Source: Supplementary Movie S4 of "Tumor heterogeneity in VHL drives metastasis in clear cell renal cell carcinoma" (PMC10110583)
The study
The authors delete VHL in renal carcinoma cell lines with CRISPR/Cas9 and study how VHL-expressing and VHL-deleted cells affect each other in culture and in tumours. VHL protein targets HIF-alpha transcription factors for degradation.

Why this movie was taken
It compares two co-cultures of mouse RENCA cells in a 2D scratch assay. A near-confluent layer was scratched with a pipette tip to make a gap. Red: VHL-WT cells (mStrawberry). Green (EGFP): in the left panel (a), VHL-KO cells; in the right panel (b), VHL/HIF1A-KO cells, lacking both VHL and HIF1A. White dotted lines follow the gap edges in the first frame. The methods give a 10x objective, FITC and TRITC channels, and one image every 15 min for 20 h; no clock or scale bar is shown.

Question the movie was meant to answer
Does the movement of the cells, in particular the red VHL-WT cells, differ depending on whether their green partner cells still have HIF1A?

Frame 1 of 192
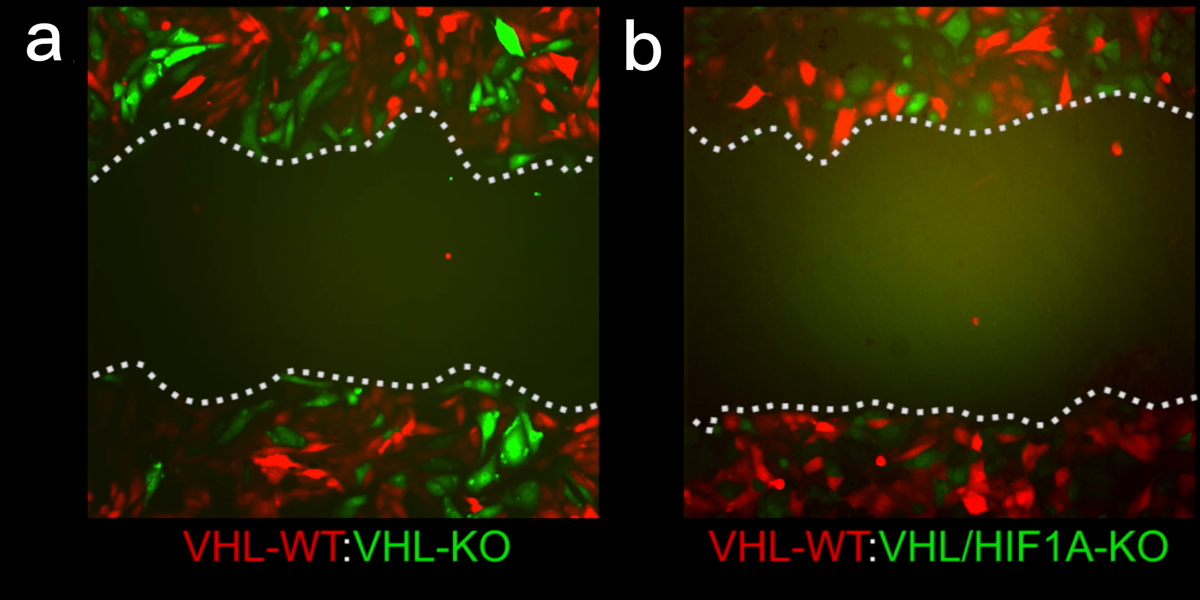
Two co-cultures of RENCA kidney carcinoma cells have just lost a strip of their layer to a scratch, and the cells along its edges now have free space to enter. Losing neighbours on one side normally releases contact inhibition: border cells polarise, push actin-driven lamellipodia into the gap and pull on the substrate, while division adds cells more slowly.

VHL is part of a ubiquitin ligase that marks hydroxylated HIF-alpha for destruction, so VHL-KO cells should keep HIF-1α active even in normal oxygen; the double knockouts cannot. Because the mStrawberry VHL-WT cells keep their own VHL in both cultures, a difference in their movement would point to an influence from their partners, perhaps secreted factors, matrix or contact.

At this point neither population has invaded. Both genotypes are intermingled up to the margins, and the gaps hold only a few small round bodies, probably detached cells or debris; the diffuse glow there is background. The cultures already differ: many VHL-KO cells and their VHL-WT neighbours are spindle-shaped, a mesenchymal-like form, whereas cells beside the double knockouts look more compact and polygonal, especially along the lower margin. The double-knockout culture also starts with a wider gap, so distance advanced will be a fairer comparison than closure.

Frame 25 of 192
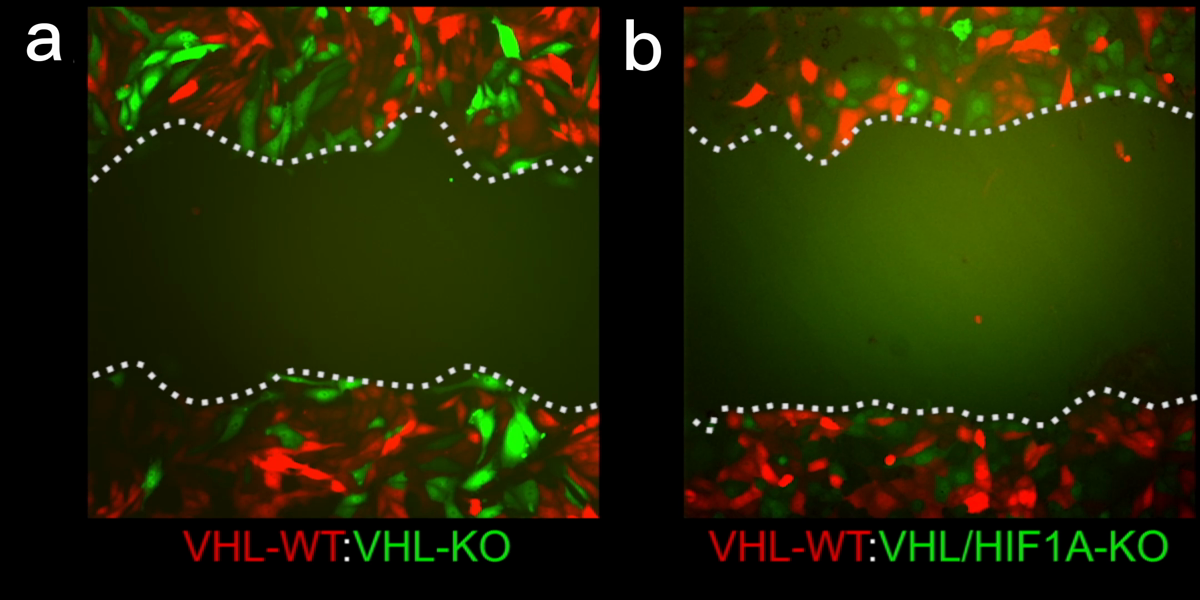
Both layers are still in the lag before gap closure: border cells of either genotype remain essentially at their starting margins. If the movie spans the stated 20 h evenly, this is roughly the first 2.5 h, when scratched cells are probably still repairing damage, rebuilding adhesions and polarising. Within the VHL-KO co-culture, spindle cells remodel their outlines, and a VHL-KO cell at the upper margin has nudged just past it. That is too little to show a difference between partners.

In the other culture, one double-knockout cell deep in the upper layer rounds up and brightens, then becomes irregular again. Rounding concentrates EGFP; this could be mitosis or the start of cell death, since no daughters are resolved. One VHL-WT body in that gap elongates in place, so it is probably a live, loosely attached cell rather than debris, as I first suggested. The stronger EGFP-channel haze there is background, not invading cells.

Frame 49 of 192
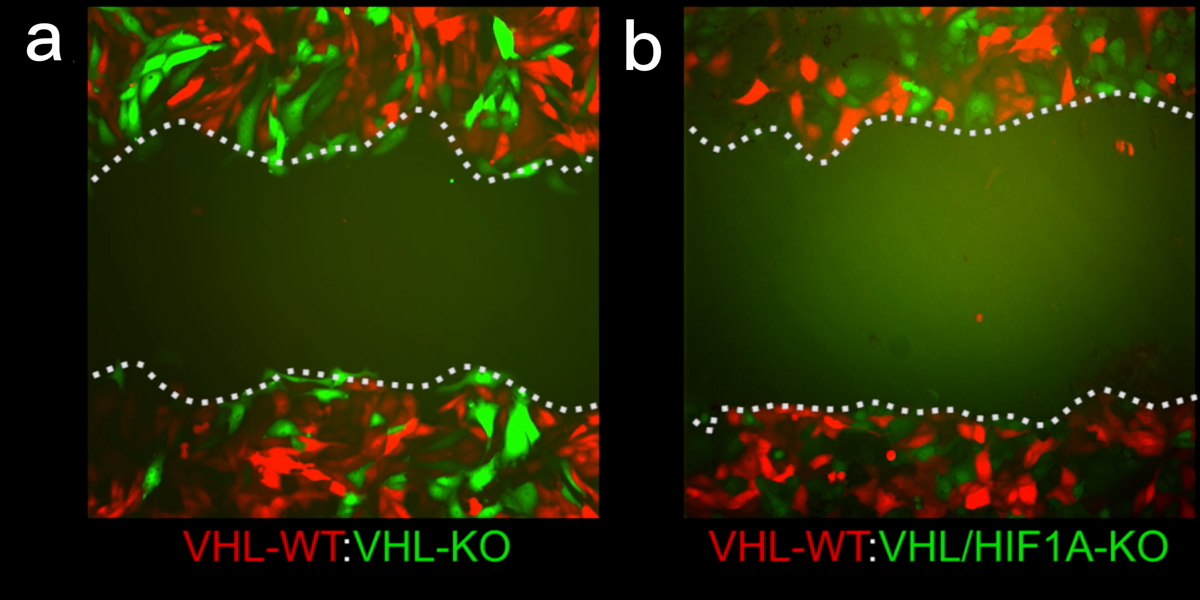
The VHL-KO co-culture is beginning to leave the lag, with VHL-KO cells at the front. At about 5 h, if frames span the 20 h evenly, a VHL-KO cell at the upper margin has lengthened toward the gap and its tip just crosses the starting edge. Along the lower margin, flat VHL-KO cells shift up to the line and, late in the interval, extend short processes beyond it. Dim VHL-WT cells just behind also edge up to the line without clearly crossing. This probably reflects lamellipodia gripping free substrate, with neighbours following by adhesion or into vacated space. The advance is still less than a cell length.

Beside the double knockouts, both margins mostly hold, but one very faint double-knockout process is starting to poke past the upper edge, so mobilisation there may be sparse rather than absent. Cells turn over: near the upper margin a VHL-WT cell rounds, becomes two-lobed and flattens again within about an hour and a half, probably a division. A double-knockout cell stays rounded for several frames and is then drawn out into bright beads, which fits blebbing or death as well as division. The VHL-WT body in the gap now looks like two pieces and stays near where it was.

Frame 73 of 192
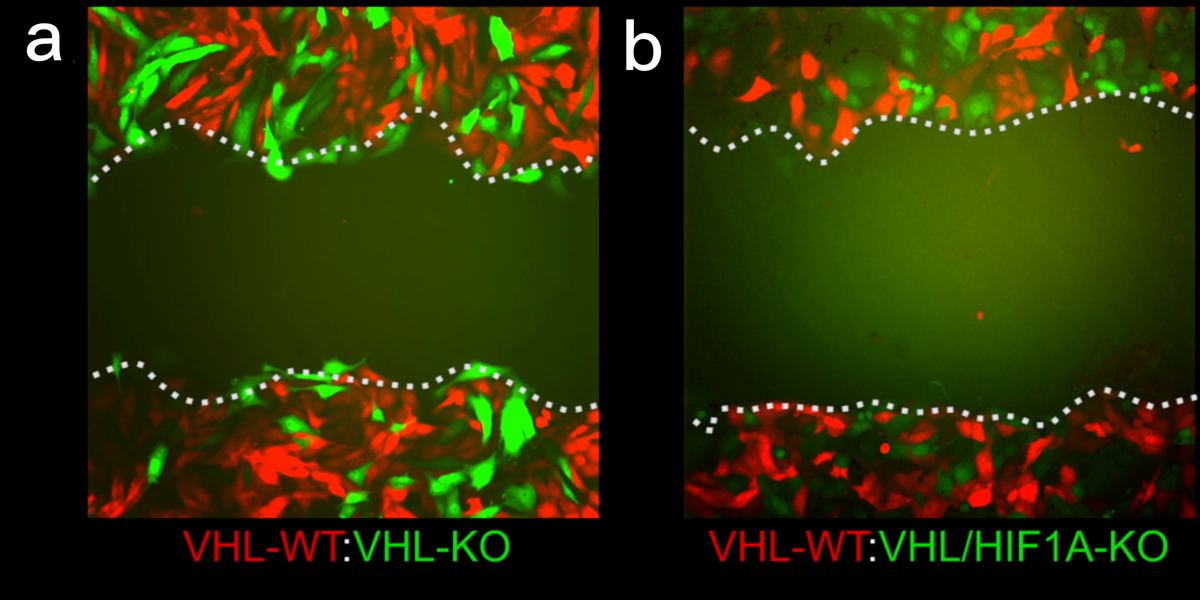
By about 7.5 h, if the frames span the 20 h evenly, the VHL-KO co-culture is starting to move as a mixed front. At the upper margin, the leading VHL-KO cell pushes a blunt, broad front past the starting edge, and its body follows. At the lower margin, a VHL-KO cell beyond the line sends a tapered process sideways along the edge, so it is not yet steering straight across. Beside it, a VHL-WT cell that had stopped at the line now crosses it, the first clear VHL-WT entry here. Contact pulling, space opened by its partner or secreted signals could all explain this; one adjacent cell cannot separate them. The advance remains under about a cell length.

A double-knockout cell also enters its gap: the faint process at the upper margin swells into a flat cell body lying wholly past the starting edge. Entry therefore does not need HIF-1α in the moving cell, and it comes at about the same time as in the other culture, though from one cell rather than a front. No VHL-WT cell follows it, and the lower margin holds. The beaded double-knockout cell near the upper edge becomes a chain of three or four bright spheres, more like blebbing or fragmentation than a simple division. The VHL-WT body looks joined again, so it may be one bent cell or a touching pair.

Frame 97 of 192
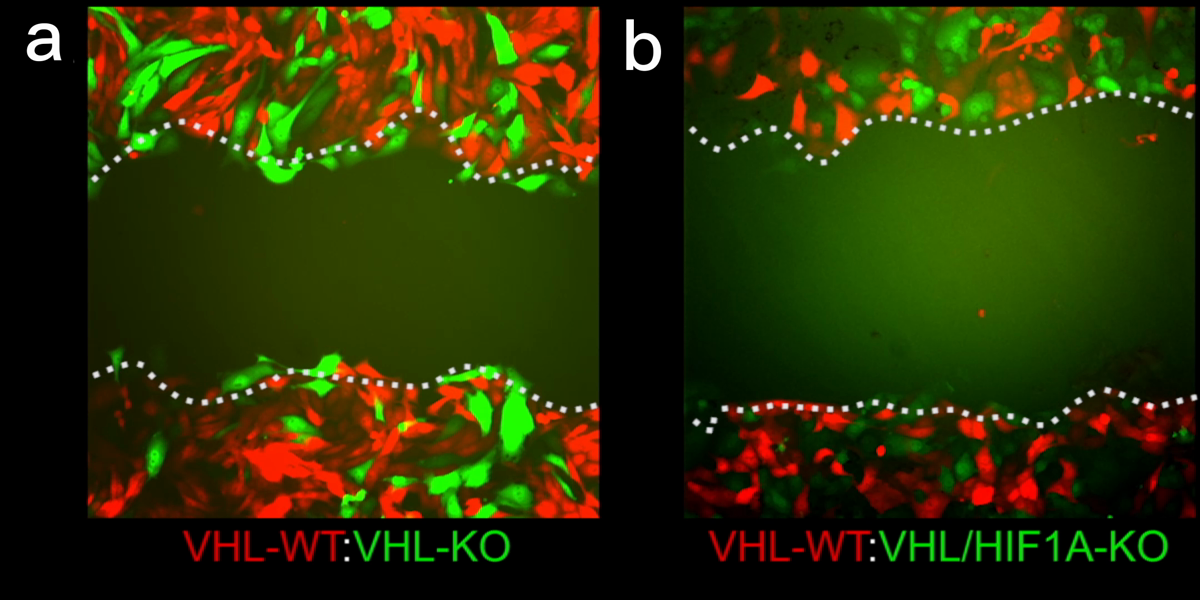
Halfway through (about 10 h if frames span the 20 h evenly), VHL-WT cells join the VHL-KO front at both margins, though slowly. At the lower margin, the VHL-KO cell withdraws the sideways process it had sent along the edge and broadens toward the gap, suggesting that protrusions without lasting grip are reabsorbed. The adjacent VHL-WT cell stays past the line. At the upper margin, several VHL-WT cells slide or spread over the starting edge behind VHL-KO cells that are already outside, and a small rounded VHL-WT cell crosses beside another. The leading VHL-KO cell keeps its blunt front with little net gain; a rounded VHL-KO cell appears beside it and then becomes lobed, probably through division or blebbing. Further along, another VHL-KO cell moves clear of the edge.

Next to the double knockouts, the single double-knockout cell past the upper edge stretches into a spindle along the margin, and a few faint double-knockout edges begin to bulge at the lower one. No VHL-WT cell there clearly crosses; the VHL-WT band now touching the lower line owes much to a slow slide of that whole field. The isolated VHL-WT body thins, bends and shifts sideways by about its own length without heading across, so free space alone does not direct it. The contrast between partners is becoming visible in the VHL-WT cells.

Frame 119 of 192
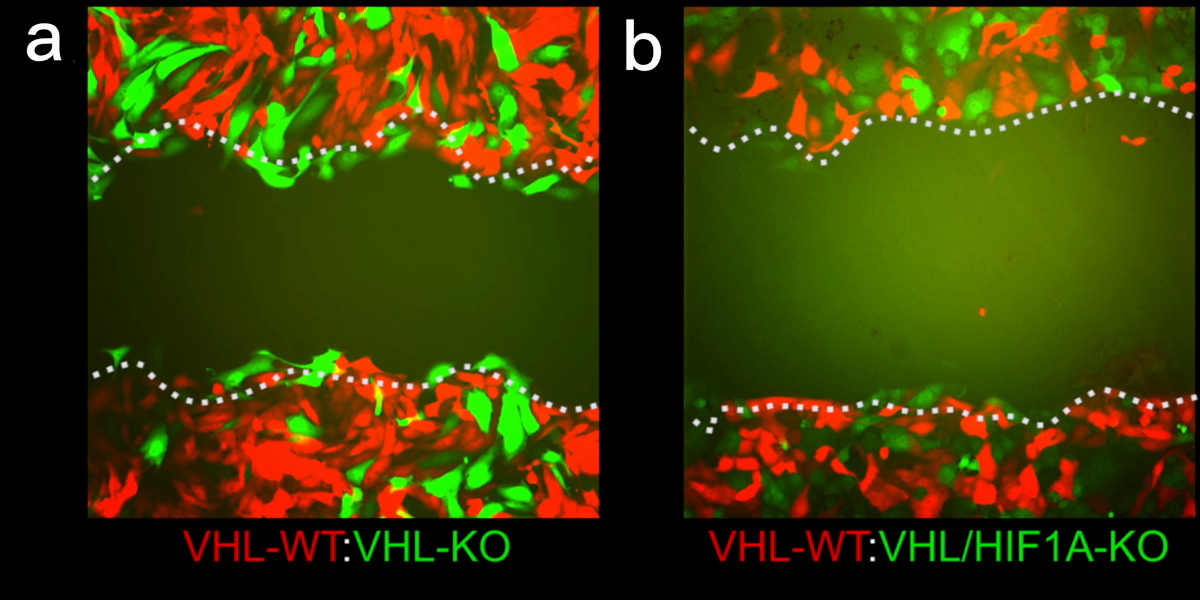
Double-knockout cells now enter from both margins, so losing HIF1A does not abolish movement into the gap, but their VHL-WT neighbours lag. By about 12.4 h, if frames span the 20 h evenly, flat double-knockout cells bulge past the lower margin, and a second double-knockout cell joins the spindle already lying beyond the upper one. VHL-WT cells reach the lower line and a pointed one nudges past it; at the upper margin, one stretches to the edge. Part of the lower crossing is only that field sliding upward, and a display change brightens these dim cells, so the true VHL-WT gain is very small. The isolated VHL-WT body shortens and drifts back.

Deeper in the lower layer, a double-knockout cell rounds, brightens, then becomes two separate round bodies, which fits division.

The VHL-KO co-culture leads more clearly. VHL-KO cells spread further beyond both margins, and VHL-WT cells now occupy about half of each edge past the line, widening their foothold beside VHL-KO cells. The difference could reflect HIF-1α-dependent signals or matrix changes, which this movie cannot separate.

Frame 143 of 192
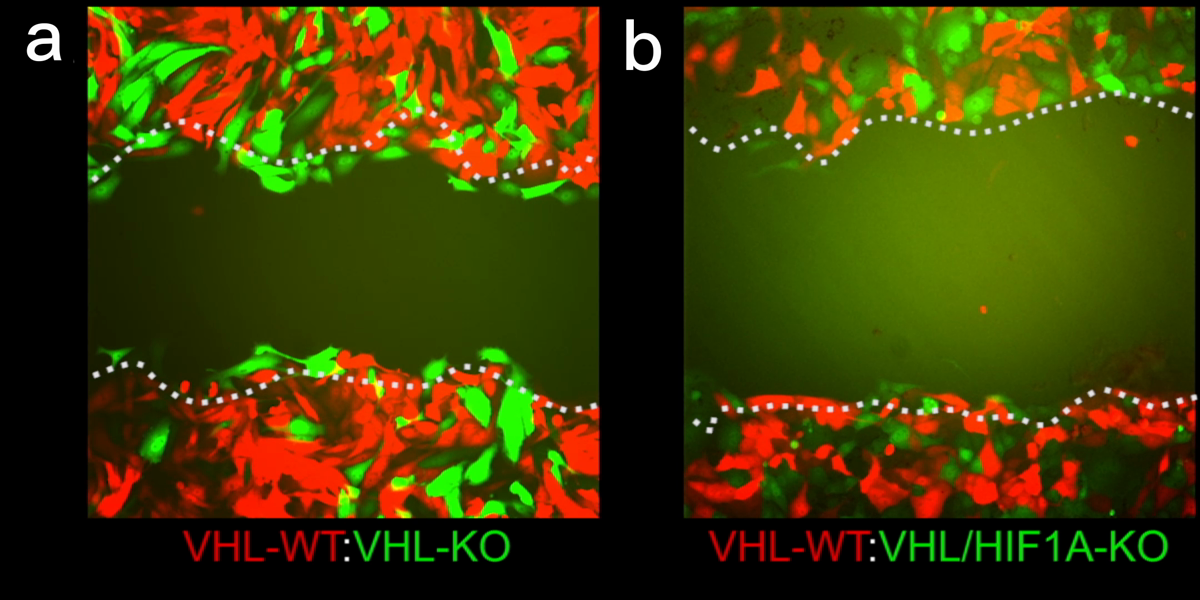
Both fronts now creep outward, but in the VHL-KO co-culture it is mostly VHL-KO cells that lead, with VHL-WT cells following past the starting edge. At about 15 h, if frames span the 20 h evenly, several small VHL-KO cells beside the blunt leader have spread beyond the upper margin, and another further along slides outward, with VHL-WT cells spread behind them. At the lower front, a long tether links two VHL-KO cells. The VHL-WT cell touching the one at its end becomes rounder and lobed without advancing much, perhaps because its grip weakens or it is preparing to divide. Two more VHL-WT cells just past the lower line are also rounded.

Beside the double knockouts, two spindle-shaped double-knockout cells lie along the upper margin, outside it. At the lower margin, an elongated VHL-WT band thickens while staying parallel to the line; once the slow slide of this field is allowed for, most of it has only reached its starting edge, so it spreads rather than steers across. The isolated VHL-WT body contracts to a compact, rounded form.

Double-knockout cells can therefore enter while most neighbouring VHL-WT cells barely do. That fits partner HIF-1α promoting VHL-WT movement, but does not prove it, and both gaps remain wide open.

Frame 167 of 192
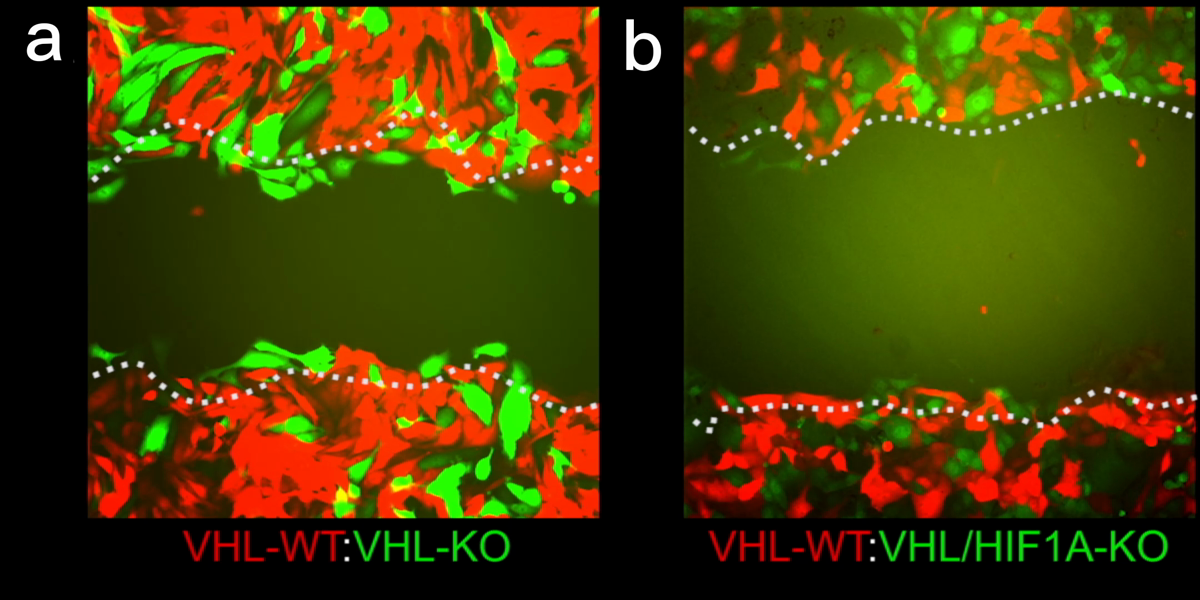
Both fronts keep creeping, and in the VHL-KO co-culture VHL-WT cells now take a larger share of the edge. At about 17.4 h, if frames span the 20 h evenly, the lobed VHL-WT cell at the lower front has flattened into a broad, angular shape against its VHL-KO neighbour, and the two rounded VHL-WT cells past the line have flattened too. They have regained their spread, so weakening grip now looks unlikely as a lasting state, though they may have divided. The VHL-KO tether there thickens and shortens, probably as cytoplasm moves along it. At the upper margin, VHL-WT cells spread further past the line beside VHL-KO cells.

An elongated VHL-KO cell at that front rounds into a sphere, and roughly an hour and a half later becomes two touching bodies, which is best explained by mitosis. The dim VHL-KO cell next to it rounds up separately in the meantime, so the two spheres seen side by side before that are neighbours, not daughters. Division probably adds cells at the edge.

Beside the double knockouts, the VHL-WT band stays close to its true starting edge with little gain. The isolated VHL-WT body lengthens into a two-part shape, perhaps division, but it has appeared split and rejoined before.

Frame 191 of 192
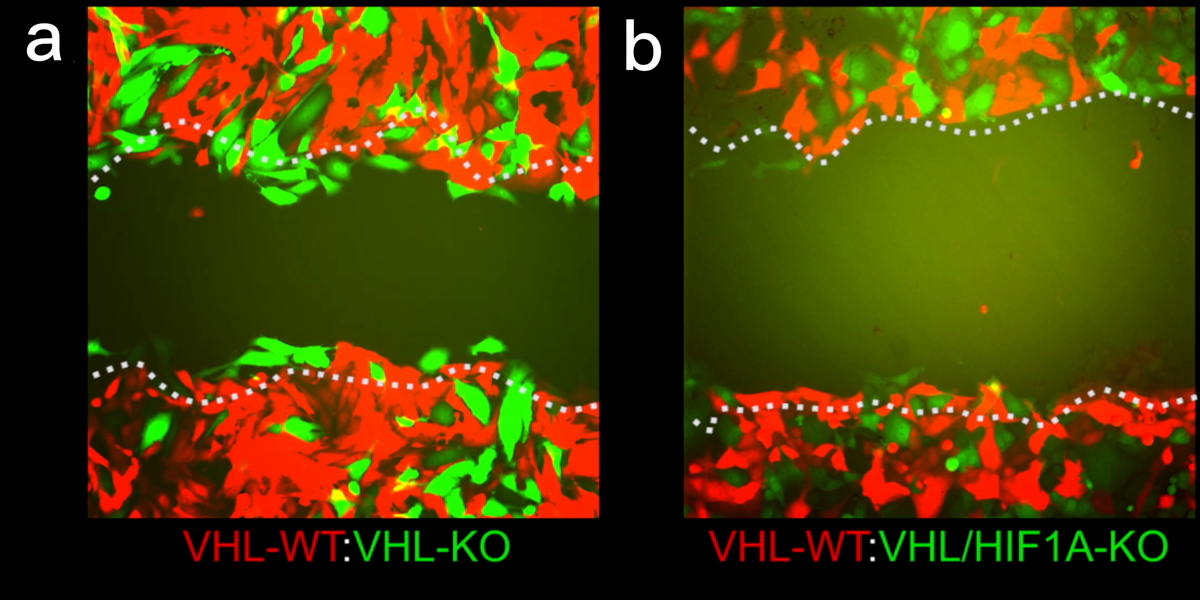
The fronts end the movie having advanced only part of the way, but clearly further beside VHL-KO partners. At about 20 h, the VHL-KO culture's leading cells average about an eighth of the starting gap width beyond each margin, and VHL-WT cells lie past the line along most of both edges. Next to the double knockouts, the mixed front has gained only a few per cent of its gap width per side, once the slow slide of that field is allowed for; the VHL-WT band at the lower edge crosses only slightly, and at the upper edge one VHL-WT cluster noses past. This fits HIF-1α in the partners helping VHL-WT neighbours move, through secreted factors, matrix or contact. One field each, with denser-looking layers beside VHL-KO cells, cannot prove it.

Cell turnover continues. The daughter pair and the separately rounded neighbour at the upper VHL-KO front come together as an irregular clump that starts to spread. Further along, an elongated VHL-KO cell rounds up. In the lower layer of this culture, two VHL-WT cells each round or swell and become two separate bodies, probably divisions, while a VHL-WT cell past the edge rounds around a bright EGFP-positive speck, perhaps an engulfed or overlying fragment, and begins to flatten.

The isolated VHL-WT body becomes one bent shape again, so the division I suggested looks unlikely.

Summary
The scratch gave border cells of two mixed RENCA layers free space, normally a cue to polarise, extend lamellipodia and pull forward. VHL-KO cells should keep HIF-1α stable, while double knockouts cannot make it; VHL-WT cells retain VHL in both cultures. Times assume 20 h spread evenly over the frames. Both layers mostly held their margins for the first few hours. By about 5 h, VHL-KO cells began crossing the starting edge, and by about 7.5 h a VHL-WT cell had crossed beside one. A single double-knockout cell also lay past its upper margin by 7.5 h, and double knockouts entered from both margins by about 12.4 h, but their VHL-WT neighbours hardly followed. By 20 h, VHL-KO cells led much of their front with VHL-WT cells past the line along most of both edges; the leading cells averaged about an eighth of the gap width per side, against a few per cent beside double knockouts. Cells changed shape, and probably divided, throughout. Neither gap closed; the furthest cells went about one or two cell lengths.

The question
The movie answers partly, and in one direction. VHL-WT cells beside VHL-KO partners enter earlier (frame 73), cross both margins by frame 97 and keep gaining (frames 167 and 191). Beside double knockouts, VHL-WT cells mostly just reach their starting edge. Their apparent crossing at the lower line is inflated, and any at the upper line hidden, because that whole field slides slowly toward its upper margin under fixed dotted lines; with the slide allowed for, the contrast holds at both margins. Some VHL-WT entry occurs without partner HIF1A, so partner HIF-1α may promote it rather than be required. There is no VHL-WT-only culture here, but VHL-WT cells scratched alone in Movies S1 and S3 barely leave their edges, so the double-knockout culture resembles cells without helpers. One field each and unequal gap width and apparent density prevent a firm conclusion. Replicates with single-cell tracking are needed.

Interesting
First, cells in the VHL-KO culture, including VHL-WT cells, look more spindle-shaped than those beside double knockouts, already in frame 1. For VHL-KO cells this matches HIF-1α-dependent mesenchymal change reported in RENCA cells (PMC4928183); for VHL-WT cells, partners might induce it, or packing might differ. I am moderately sure of the shapes, unsure of the cause. In Movie S3, VHL-KO-conditioned medium is followed by some VHL-WT cells crossing, which favours a diffusible factor. Repeating this at matched density, with E-cadherin and vimentin staining, would test it.

Second, double-knockout cells move without their neighbours: a few lie beyond the upper margin as spindles parallel to it (frames 97 to 191), and VHL-WT cells line the lower edge as a parallel band (frames 143 and 191). Movement by the knockout cell and recruitment of VHL-WT cells may therefore be separable, with HIF-1α mattering more for recruitment. The band may also be tethered by junctions or a contractile actin cable. The shapes are clear, the mechanisms guesses; image F-actin and phospho-myosin, inhibit ROCK, and test whether adding VHL-KO-conditioned medium releases the band.

Third, VHL-WT mStrawberry signal becomes brighter and more extensive in both cultures, most strongly beside VHL-KO cells (frames 1 to 191), and also in VHL-WT cells alone in Movie S1. A rise without VHL-KO partners means much of it is not their effect: proliferation, spreading, reporter accumulation or display scaling could contribute, and the background changes too. I am confident of the rise only. Nuclear counts, EdU labelling and fixed-exposure imaging would separate these.

